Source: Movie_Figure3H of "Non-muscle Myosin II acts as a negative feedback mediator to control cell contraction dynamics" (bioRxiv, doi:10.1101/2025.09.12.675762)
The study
The authors use adherent human U2OS cells to study the signal network that controls local cell contraction, which includes the contraction regulator Rho, its activator GEF-H1 and non-muscle Myosin II. They alter ROCK1, a kinase that activates Myosin, and test what this does to network dynamics.

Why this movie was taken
It belongs to the experiments on long-term expression of constitutively active ROCK1 (CA-ROCK1), with two network components imaged together in one cell. The cell co-expresses mCherry-CA-ROCK1 (not displayed), mTurquoise-Myosin IIa heavy chain (magenta) and mCitrine-GEF-H1 C53R (green). GEF-H1 C53R is a mutant that does not bind microtubules; it stimulates the network, and its recruitment to the plasma membrane is used as a readout of local Rho activity. Single overlay panel, TIRF microscopy, so signal comes from near the attached cell surface. Imaging started 42 h after plating on collagen-coated glass. One frame every 8 s, for about 13 min; clock in min:sec. Scale bar 10 µm.

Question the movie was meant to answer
In a cell expressing CA-ROCK1, where in the attachment area are the GEF-H1 C53R and Myosin IIa signals found, how do they change over time, and how do they relate to each other?

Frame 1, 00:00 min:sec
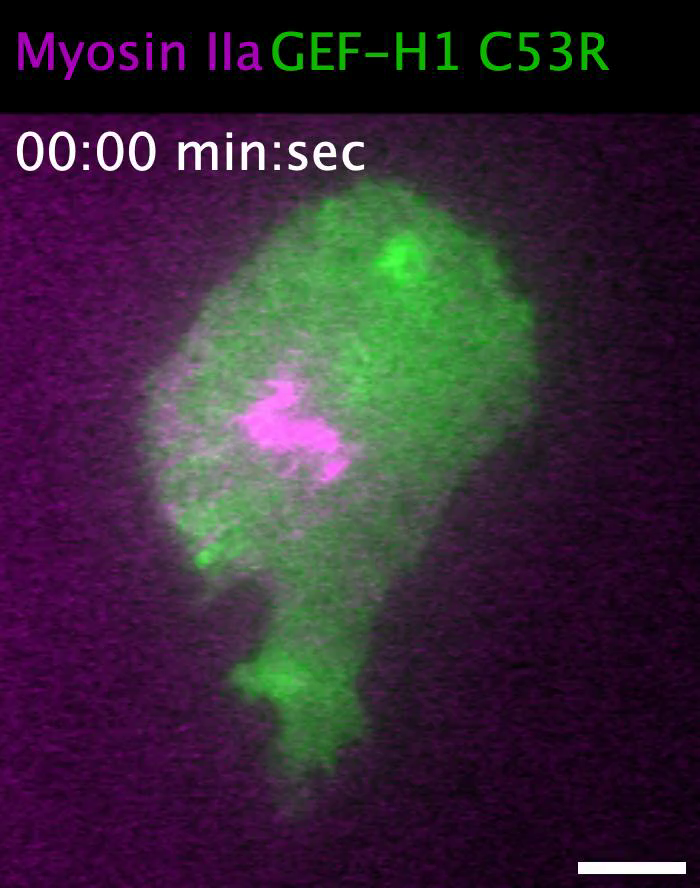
Adherent U2OS cells control local contraction through a network in which GEF-H1 activates Rho, and active Rho recruits more GEF-H1 to the membrane. Rho also works through ROCK, which promotes Myosin II activity by raising light-chain phosphorylation, so that filaments assemble and pull on actin. In earlier work on these cells, Myosin acted as delayed negative feedback, partly by holding GEF-H1 inactive, so Rho activity came in pulses and travelling waves [PMC7710677]. Here constitutively active ROCK1 drives Myosin without needing Rho, so the movie tests whether the two components still follow each other in space and time. The C53R mutant cannot be stored on microtubules, so its membrane signal mainly reports Rho activity.

The cell now holds its brightest Myosin IIa in one compact, jagged aggregate about 10 µm across, inside the attachment area of the main cell body, with weak diffuse Myosin mainly between it and the nearby edge. This probably reflects prolonged ROCK activity having over-contracted actomyosin into a clump. GEF-H1 C53R covers the whole attached membrane, including the Myosin side, and is only about a tenth lower over the aggregate than around it. Brighter GEF-H1 patches lie near the far margin of the body, at a side edge, in the side lobe of the narrow tail, and diffusely a few micrometres from the aggregate. The sites of strongest signal therefore differ, but GEF-H1 is not excluded from Myosin-rich membrane. A single frame cannot show whether either one pulses, and uneven membrane contact could also brighten the GEF-H1 patches in TIRF.

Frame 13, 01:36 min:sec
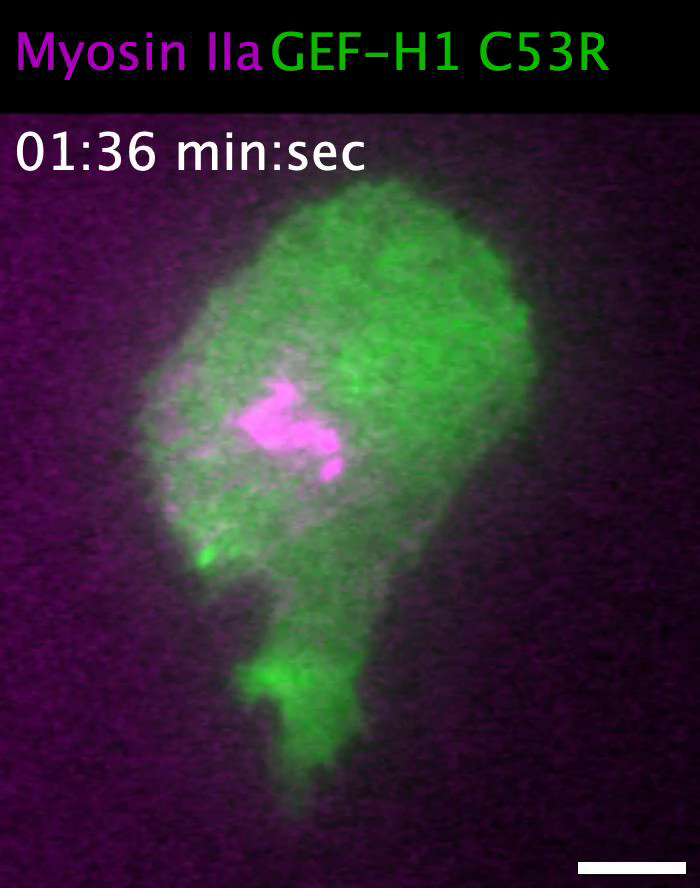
The cell switches off one local site of GEF-H1 C53R recruitment while its contracted Myosin stays put. The patch near the far margin of the body, about 4 µm across, holds for roughly the first 40 s, then weakens and has merged into the surrounding level by about 01:20 to 01:36. Rho activity there has probably ended like a single pulse. Surrounding membrane signal persists, which argues against broad detachment, though flattening of a small membrane fold could look similar.

No Myosin IIa build-up is visible at this site as the patch fades, so the delayed Myosin response expected from the normal network is not evident here. Myosin may be trapped in the aggregate, with too little free to be recruited, and another inhibitor may end the pulse. The aggregate keeps its position and its area of about 39 µm², while a small knob at one end becomes more distinct, a minor rearrangement rather than measurable compaction. GEF-H1 remains enriched in the tail and at the side edge, so not all patches are short-lived.

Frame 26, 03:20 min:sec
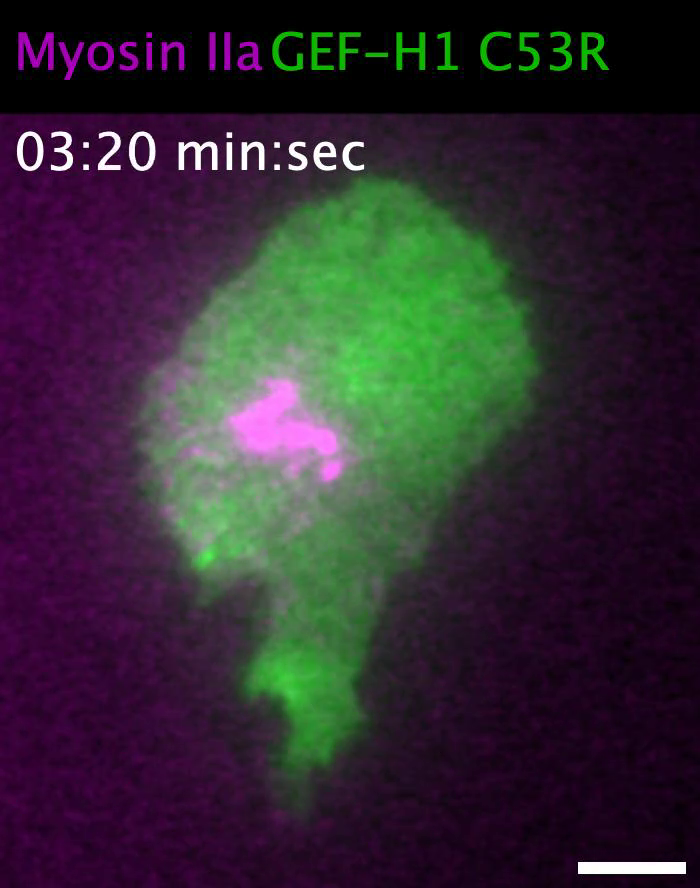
The cell makes no full GEF-H1 C53R pulse and no travelling wave over these 104 s. The site that switched off earlier stays near the surrounding level, apart from a weak rise of under a tenth at about 02:24 to 02:48 that fades within half a minute. This could be a failed firing, in which Rho amplification starts but does not take hold, although so small a change might also come from membrane contact. The body keeps a broad, slightly mottled GEF-H1 signal, strongest on the side away from the nearby edge of the Myosin IIa aggregate. Recruitment at the side edge and in the tail persists, so Rho activity there is probably sustained, although closer membrane contact or thicker cytoplasm could contribute.

The Myosin aggregate holds its position but grows by about a tenth, mostly toward its nearby cell edge. Constitutive ROCK1 activity probably keeps filaments assembled and lets it collect a little more Myosin, though a closer approach to the glass would look similar. Faint Myosin strands beside it show no build-up that follows GEF-H1. The tail's small side lobe draws in by about 1 µm, a minor retraction without visible Myosin accumulation.

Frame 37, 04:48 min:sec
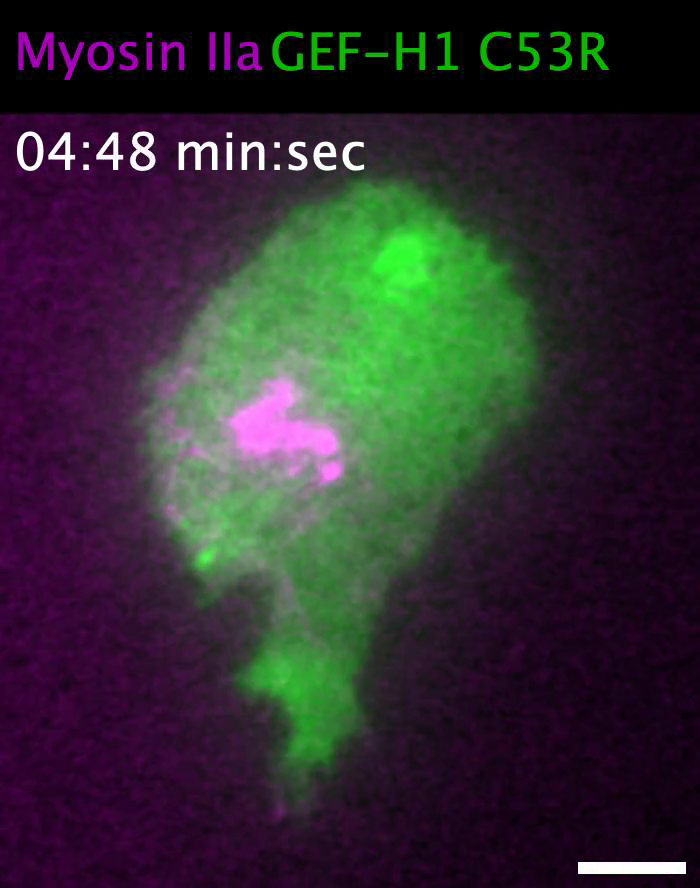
The cell starts a new, local pulse of GEF-H1 C53R recruitment near the far margin of the body, about 18 µm from the Myosin IIa aggregate. The site is indistinct until about 04:00, faintly enriched by 04:16, and then brightens quickly while it expands, from a patch roughly 4 µm across at 04:24 to about 7 µm by 04:48, reaching further toward the body centre. This slow start and fast rise fit positive feedback, in which active Rho recruits more GEF-H1, and the widening suggests that activation passes to adjoining membrane. The patch arises in the same region as the one that faded earlier, so this membrane probably recovered and can fire again: CA-ROCK1 has not abolished Rho pulses here. Because the cell outline barely changes, broad spreading is unlikely, although a local change in membrane contact remains possible.

No Myosin IIa enrichment is visible at the patch yet, but a delayed response could still follow. The aggregate stays in place, so its Myosin is not visibly redistributed toward the new Rho activity.

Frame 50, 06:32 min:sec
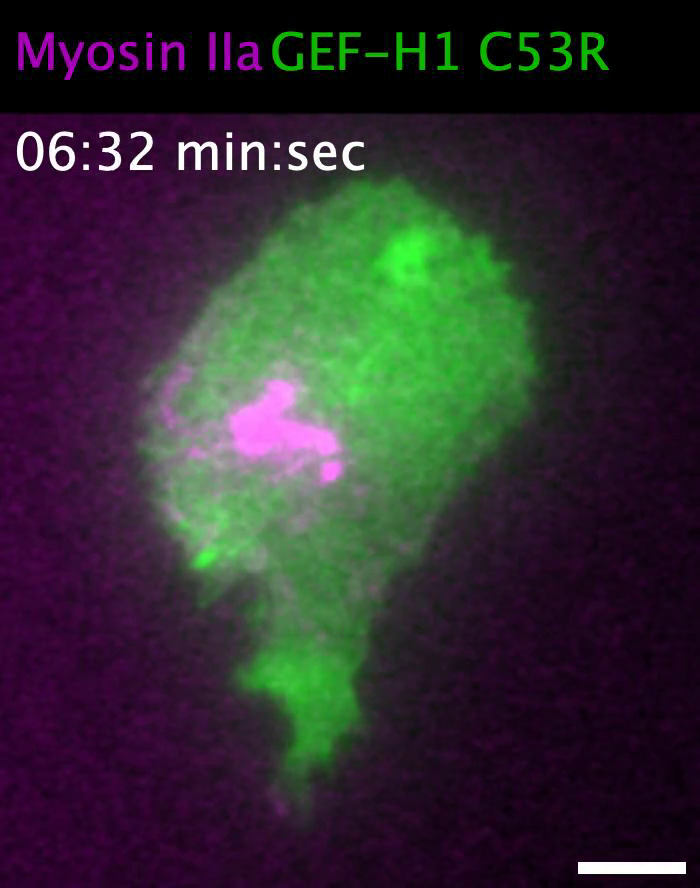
The cell brings the new GEF-H1 C53R pulse to its greatest extent and then winds it down slowly. The patch spreads a further few micrometres from its core toward the body centre and is widest around 05:04 to 05:20, about a minute after it first appeared. Its inner part then recedes first, so that by about 05:50 mainly the original core remains, still enriched at 06:32. Rho activity therefore spreads quickly and retreats slowly; the core is saturated for much of this time, so its true peak cannot be timed. The active state passes to neighbouring membrane for a short distance but fails to detach and travel as a wave.

No Myosin IIa enrichment appears at the patch, even more than a minute after it was widest, so the delayed response left open earlier has not come. The pulse is probably being ended by something other than locally recruited Myosin, such as another Rho inhibitor or local depletion of GEF-H1, although Myosin too sparse to see could contribute. The main aggregate stays in place and continues to enlarge slightly. Faint Myosin near the cell edge on its other side gathers into a clearer short arc, perhaps a small local contraction, but far from the GEF-H1 pulse.

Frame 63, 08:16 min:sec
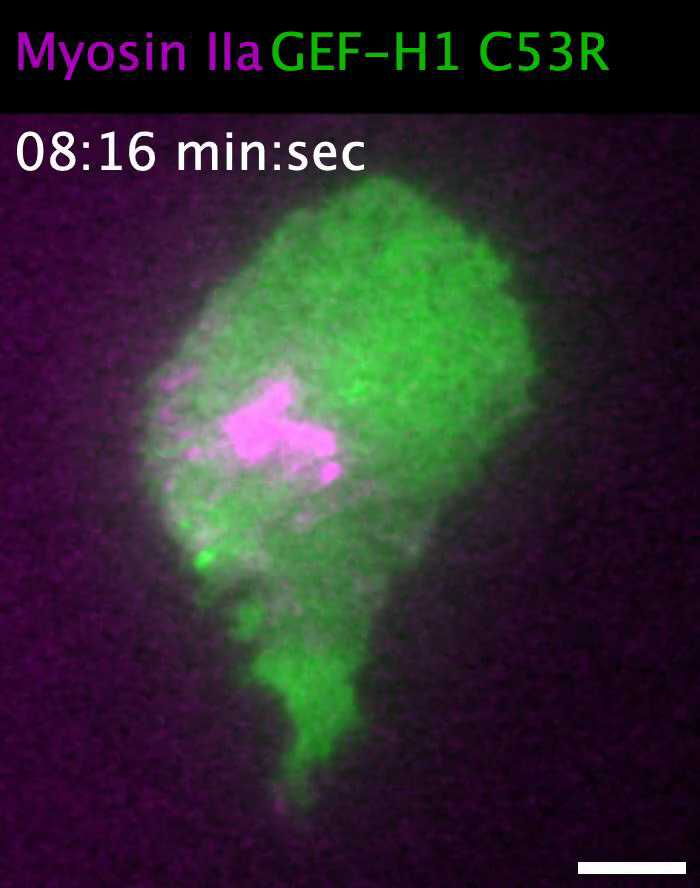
The cell completes its second GEF-H1 C53R pulse and returns this membrane to the surrounding level. The patch near the far margin is still clear at 07:04, faint by 07:28 and hardly distinguishable by 07:44 to 08:00. Local Rho activity therefore lasted a little over three minutes, after nearly three minutes without a full pulse. The neighbouring membrane keeps its signal and the margin barely moves, so broad loss of contact is an unlikely explanation. No Myosin IIa builds up here before, during or after the decline, which strengthens the case that visible Myosin recruitment is not needed to end the pulse. Another Rho inhibitor probably acts.

Meanwhile the cell changes its attachment near the tail. A small GEF-H1-containing patch appears in the notch between body and tail and brightens, still set off from the body by a dark rim, so membrane is probably making new contact with the glass there. The tail's side lobe draws back over the same minutes, and GEF-H1 brightens and widens at the side edge. The Myosin aggregate enlarges while staying in place, and the Myosin arc beyond it varies in outline without disappearing, so it is a shifting but persistent band.

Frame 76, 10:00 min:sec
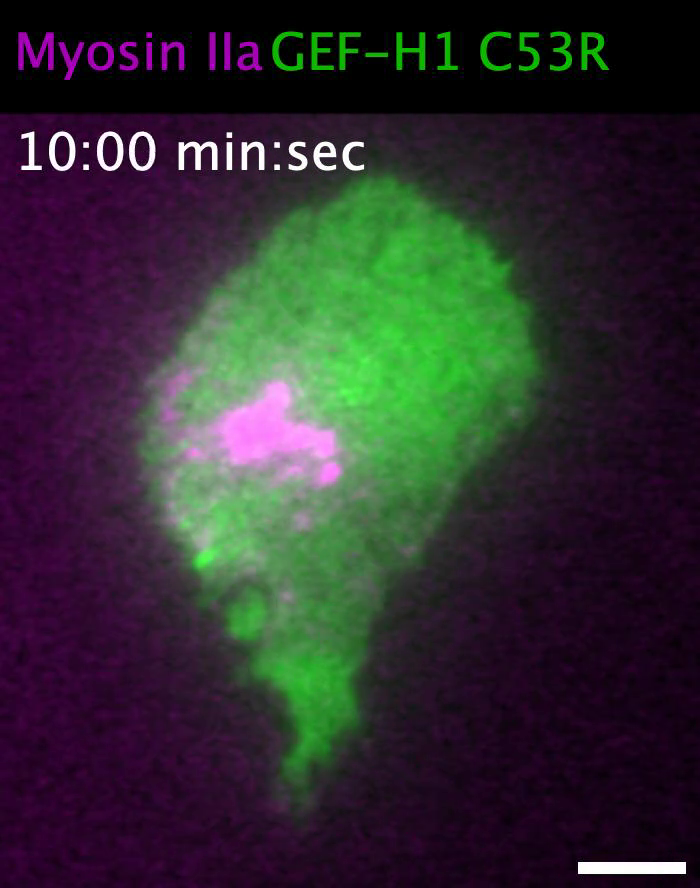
The cell is quiet again at its pulsing site: no new GEF-H1 C53R pulse or wave appears, and the site near the far margin stays at the level of its surroundings. It has been silent for about two minutes, still less than the nearly three-minute gap before the second pulse, so this cannot distinguish recovery from a lasting loss of excitability. GEF-H1 remains broadly enriched across the body beyond the Myosin IIa aggregate, in the tail and at the side edge. In the notch beside the tail, the small GEF-H1 patch becomes brighter, rounder and about 3 to 4 µm across, while a narrow dark rim still separates it from the body. This fits membrane continuing to attach there better than retraction, although Rho-dependent recruitment could add to the signal.

The Myosin aggregate keeps its place but expands slightly toward the nearby cell edge, where the Myosin arc and small clusters also become more distinct. Contractile filaments probably continue to gather on this side of the cell, in the absence of any GEF-H1 pulse.

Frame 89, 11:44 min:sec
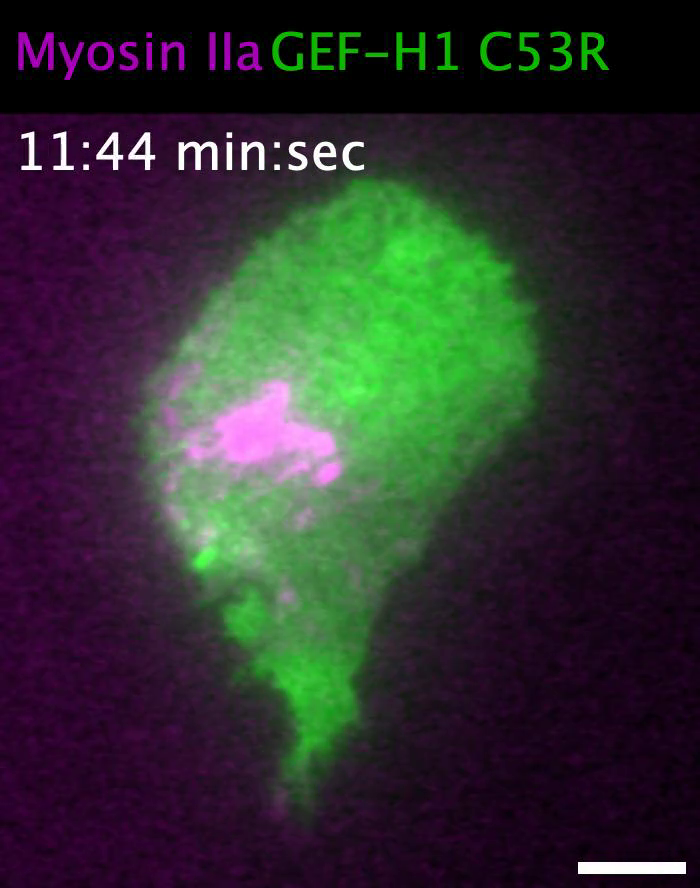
The cell appears to be starting a third round of GEF-H1 C53R recruitment near the far margin of the body, in the region of the previous pulses. The site stays close to its surroundings until about 10:56, then enriches faintly by 11:12 to 11:28 and forms a small, diffuse patch at 11:44. The quiet gap was a little over three minutes, roughly like the previous one, which favours recovery of excitability over the lasting loss left open earlier. The patch is still weak and rises together with a slight brightening of the wider body, so a full pulse is not yet established.

No Myosin IIa accumulates there. The aggregate instead connects with a small cluster on its edge-facing side, probably as neighbouring filaments coalesce, and the arc beyond it keeps strengthening. Some diffuse Myosin overlaps GEF-H1 near the side-edge spot, so segregation is not absolute. The patch in the notch beside the tail brightens, becomes irregular in outline and approaches the body across a narrowing dark rim, suggesting that membrane contact is still extending there.

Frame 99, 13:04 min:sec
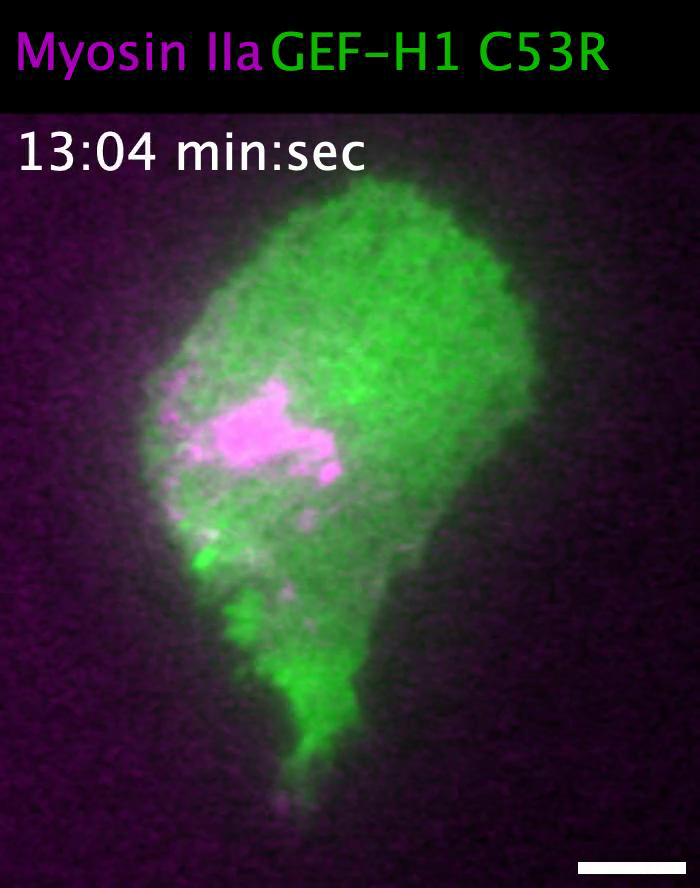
The cell lets its third round of GEF-H1 C53R recruitment die out before it becomes a full pulse. The weak patch near the far margin is still distinct at 12:00 and fades sharply by 12:08, leaving only slight, fluctuating enrichment, with a small rebound near 12:32, until the site is level with its surroundings at 13:04. Its main phase lasted only about a minute, against more than three for the second pulse. Positive feedback between Rho and GEF-H1 probably began here but stayed too weak to overcome inhibition. Because the preceding quiet gap was at least as long as the earlier one, recovery time alone does not explain the failure, and firing at this site is probably variable rather than clock-like.

No Myosin IIa appears there, so even this weak event ends without visible Myosin recruitment. The aggregate stays in place and is now about one and a half times its starting area, having extended toward the nearby edge, where the Myosin band has also strengthened. Over the whole movie, GEF-H1 pulses at one site while Myosin gathers slowly at another: the two are largely uncoupled in time and strongest in different places, although GEF-H1 is present on the Myosin side too. Without a control cell, this movie alone cannot assign that to CA-ROCK1.

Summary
GEF-H1 activates Rho, and active Rho recruits more GEF-H1. Rho also acts through ROCK to assemble Myosin II, normally a delayed inhibitor [PMC7710677]. In this CA-ROCK1 cell, most bright Myosin IIa stays in one aggregate, while GEF-H1 C53R covers the whole attached membrane. One site near the far margin is already enriched in GEF-H1 at 00:00 and fades by about 01:30. After a weak flicker near 02:40, it fires again from about 04:16, spreads several micrometres inward, is widest around 05:04 to 05:20 and ends by about 07:44. A weak third event lasts from about 11:12 to 12:08, with slight enrichment lingering afterwards. None becomes a travelling wave or gathers visible Myosin, so another inhibitor probably ends these pulses. Meanwhile the aggregate grows steadily from about 39 to 62 µm², extending toward the nearby edge and joining a small cluster there, and a Myosin band along that edge strengthens. From about 06:30, a new GEF-H1-containing contact appears and grows in the notch between body and tail.

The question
The movie answers this clearly for location and partly for dynamics. Myosin IIa is concentrated in a persistent, slowly growing aggregate and in a band along the adjacent edge. GEF-H1 C53R is broad, including on the Myosin side, and only about a tenth lower over the aggregate. It is brightest in transient far-margin patches (00:00, 04:48 to 06:32, 11:44), at a side-edge spot that enlarges, and in a lasting diffuse patch a few micrometres from the aggregate. The signals therefore peak in different places but are not mutually exclusive. GEF-H1 pulses occur without a measurable Myosin response within the following three minutes (06:32, 10:00, 13:04), and Myosin changes slowly and not in step with them. In another cell of this study imaged for the same pair (Movie_Figure1), Myosin follows GEF-H1 at the same places by about 40 to 70 s. That contrast supports uncoupling here, but it compares single cells, so it cannot assign the cause to CA-ROCK1. Sparse Myosin could be missed beside so bright an aggregate.

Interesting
1. GEF-H1 repeatedly enriches at nearly the same site, with full or partial events separated by about three minutes and a weaker flicker between. This membrane may hold a lasting, excitable Rho-activating platform that sometimes fails to fire fully. I am fairly sure of the recurrence, but less sure of the cause, because membrane folding could contribute. Imaging a Rho sensor with a neutral membrane marker would test this.

2. The Myosin aggregate grows by about half while the band along the nearby edge strengthens and small clusters appear toward the tail. Constitutive ROCK1 activity may keep gathering Myosin without a local Rho pulse. I am sure of the larger bright area, but not that Myosin is added, because the aggregate is saturated and could also move closer to the glass. Photobleaching the aggregate, and separately inhibiting ROCK, would measure exchange and dependence.

3. A GEF-H1-containing patch forms in the notch between body and tail (08:16, 10:00, 13:04) while the tail's side lobe draws back, without clear Myosin build-up in the patch. This could be protrusion or new contact beneath membrane that was lifted off the glass, perhaps allowed by weak local contraction. I am sure of the new patch, but unsure of the mechanism. Combined TIRF and confocal imaging with actin and membrane markers would separate these.

